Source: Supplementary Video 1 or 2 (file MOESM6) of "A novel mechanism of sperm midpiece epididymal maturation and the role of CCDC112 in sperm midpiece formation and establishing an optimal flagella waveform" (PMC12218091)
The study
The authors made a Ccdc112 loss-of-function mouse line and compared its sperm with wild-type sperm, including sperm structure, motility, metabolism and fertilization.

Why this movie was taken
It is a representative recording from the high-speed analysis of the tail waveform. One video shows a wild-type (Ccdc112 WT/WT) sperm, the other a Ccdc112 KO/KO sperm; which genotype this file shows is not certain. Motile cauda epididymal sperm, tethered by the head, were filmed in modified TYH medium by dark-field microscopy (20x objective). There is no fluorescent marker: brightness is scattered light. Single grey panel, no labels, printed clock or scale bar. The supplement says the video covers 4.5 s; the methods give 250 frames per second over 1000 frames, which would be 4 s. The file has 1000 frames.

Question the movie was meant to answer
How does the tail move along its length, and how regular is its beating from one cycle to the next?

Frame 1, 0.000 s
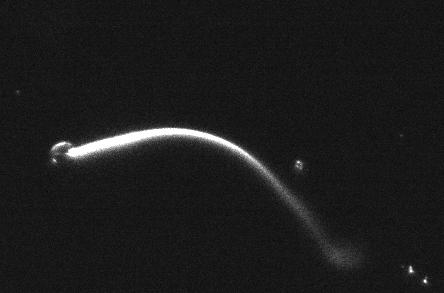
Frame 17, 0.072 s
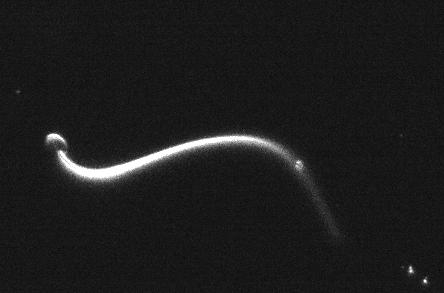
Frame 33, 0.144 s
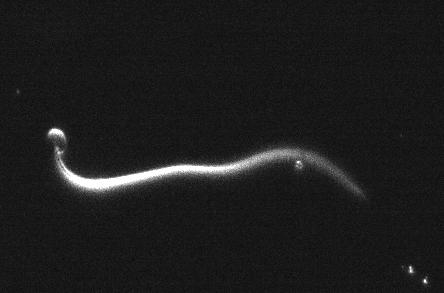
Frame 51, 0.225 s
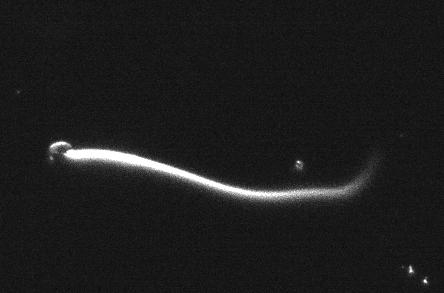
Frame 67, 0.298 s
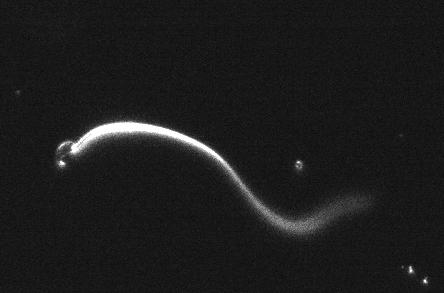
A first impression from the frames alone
The neck swings at a near-constant rate into the compact bend and ends that stroke at a variable point, but recovers in a time that depends little on depth. Seen: the neck kymograph is a skewed sawtooth. The swing into the compact bend is close to a straight line with a similar slope in every beat, so deep excursions (near 0.15, 0.47, 1.07 and 2.28 s) look like strokes that simply ran longer, not faster. The return starts fast, then slows, takes roughly the same time from deep or shallow turning points, and ends at nearly the same place. Inference: one switch is tightly set by position or curvature and the other is loosely set. The linear stroke would be motor-driven at roughly constant speed, and the decelerating return would begin with elastic release of stored bend. This goes beyond the noted depth-duration link because it suggests that a variable stop, rather than variable motor speed, sets cycle length.

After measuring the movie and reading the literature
Sperm neck bend holds for a variable time
In 2 of 2 tethered mouse sperm filmed, most of the beat-to-beat irregularity came from how long the tail base stayed bent one way before reversing, while the opposite half of the beat took a much steadier time.

A mouse sperm tail bends alternately to either side, and no two cycles last exactly as long. The first reader saw, along one line behind the head, a straight swing into a compact bend that ended at a variable point, then a decelerating return of fixed duration. I asked whether that is the tail's own behaviour.

Along the fixed line, in this movie, it is: over 13 beats the stroke is linear, its rate varies by 5%, and depth follows duration (r=0.88), not rate (r=0.11). But the head pivots with the tail, so the line samples changing places. Measured at fixed distances from the neck, the straight stroke vanishes: the bend grows fast, then slows to a creep, and the return also decelerates. The second cell's fixed line does not repeat the pattern; there depth follows rate. A constant-speed motor stroke and an elastic recovery are therefore not supported.

What survives is a variable stop of another kind. Splitting each cycle at mid-bend, time in the compact bend has SD 2.2 frames and the rest 0.7; the first carries 89% of the period covariance. In the other movie the values are 4.1 and 1.0. So 2 of 2 cells, 27 beats, agree (permutation p=0.0001 and 0.001), far above tracking noise of 0.13 frame. The strength leans on the longer and shorter holds: without the three most extreme, p is 0.09 and 0.11. The other cell's unbending phase is also less regular.

By eye, the held bend is concave away from the hook in both mirror-image heads, matching the mean midpiece curvature reported for tethered mouse sperm (PMC8159377).

Why the wait varies is untested. A switch approached slowly would turn small noise into timing jitter, as hysteretic models allow. Yet a fixed bend threshold is not supported, because longer waits end in larger bends (r=0.84 and 0.60). Earlier beats and distal shape at onset predicted nothing, and tether effects cannot be excluded without free cells.

The source paper plots curvature kymographs and shape cycles and describes between-beat variability, but its waveform section and Fig. 4 do not divide the cycle. The nearest opened work, in Chlamydomonas, already reports phase-dependent noise and linked beat size and period (PMC7616081). What is left as new is the one-sidedness in mouse sperm, a new case of a known kind resting on two tethered cells.

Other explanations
1. Fixed-line geometry and head pivoting make the stroke look straight: the same beats are linear at x=80 px but decelerate in bend angle, and the head turns with the tail. Evidence against it as a cause of the hold variability: that persists in the bend difference, which cancels rigid rotation. About 90% for linearity.
2. Tether or surface sticking delays release. For: heads are tethered and pivot. Against, mildly: the same hook-relative bend is held in two mirror-image heads. Untested without free cells; about 20%.
3. A few exceptional beats create the asymmetry. For: permutation p rises to 0.09 and 0.11 when the 3 most extreme holds are dropped. Against: direction is unchanged (SD 1.53 vs 0.70; 1.80 vs 1.04), and it is present in both halves of each movie (main 2.4, 2.31 vs 0.83, 0.61; other 3.66, 4.72 vs 1.17, 0.96). About 15%.
4. Release when the distal wave reaches a fixed place. Inflection SD at release (18 px main) is no smaller than at fixed times after onset (6-19 px); distal angles at stroke start do not predict duration (|r|<=0.20). One weak pointer for: inflection 12 frames after onset, r=0.75 with hold in main (n=14), but -0.04 in the other. Dim tail, noisy; about 15%.
5. Slow calcium or energy drift. Against: no serial correlation. For: the other cell drifts and has two of its three longest holds late. About 15%.
6. Tracking artefact. 43 of 500 main frames had neck jumps, interpolated. Against: interval noise 0.13 frame; the neck-free fixed line gives SD 2.27 vs 1.01. About 5%.

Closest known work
Nearest: PMC7616081 (opened, passages), Chlamydomonas. Same: noisy beats, phase-dependent waveform noise, per-beat area and period strongly correlated (a depth-duration link). Differs: noise peaks at both stroke transitions, period jitter is not assigned to one bend, and intervals have long memory. Left as new: in mouse sperm, the timing noise sits mainly on one side of the beat (2 of 2 cells).
PMC8159377 (opened, passages): head-tethered mouse sperm, same method lineage. Same: midpiece mean shape concave in the anti-hook direction, cycle-time distributions. Differs: no split of cycle time into phases found.
PMC5680276 (opened, passages): tethered human sperm, sawtooth curvature in time, second harmonic. Differs: mean waveform, not beat-to-beat jitter.
PMC10063217 (opened, passages): model of hysteretic switching at a curvature threshold. Differs: no one-sided timing noise in passages read.
PMC8048621 (opened, passages): geometric clutch; no hold-time statistics found.
PMC4354980 (opened, passages): mouse flagellar asymmetry and tethering; no phase-resolved timing found.
PMC6249098, PMC8217517: abstracts only.

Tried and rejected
Constant-rate motor stroke as a general rule: decelerates at fixed arc length and fails on the second cell's fixed line.
Elastic-release return as a distinct phase: both half-cycles decelerate.
'All other phases are fixed': withdrawn for the second cell (fall CV 0.18-0.32).
Prediction of stroke duration from previous stroke, previous return, start angle or distal angles at onset: nothing significant.
Fixed inflection position at release: no support. Fixed bend threshold: not supported (maximum bend grows with hold, r=0.84, 0.60).
Distal segments beyond 70 px in main: SD rises on both sides (4.36 vs 2.12; 5.91 vs 3.14), dim tail, not interpreted.
Fixed-line 20-80% phases in the second cell: rise takes 61% and hold 18% of period covariance because of drift, which does not fit my reading, though mid-level times do (4.14 vs 1.36).
First neck detection jumped in deep bends; corrected.

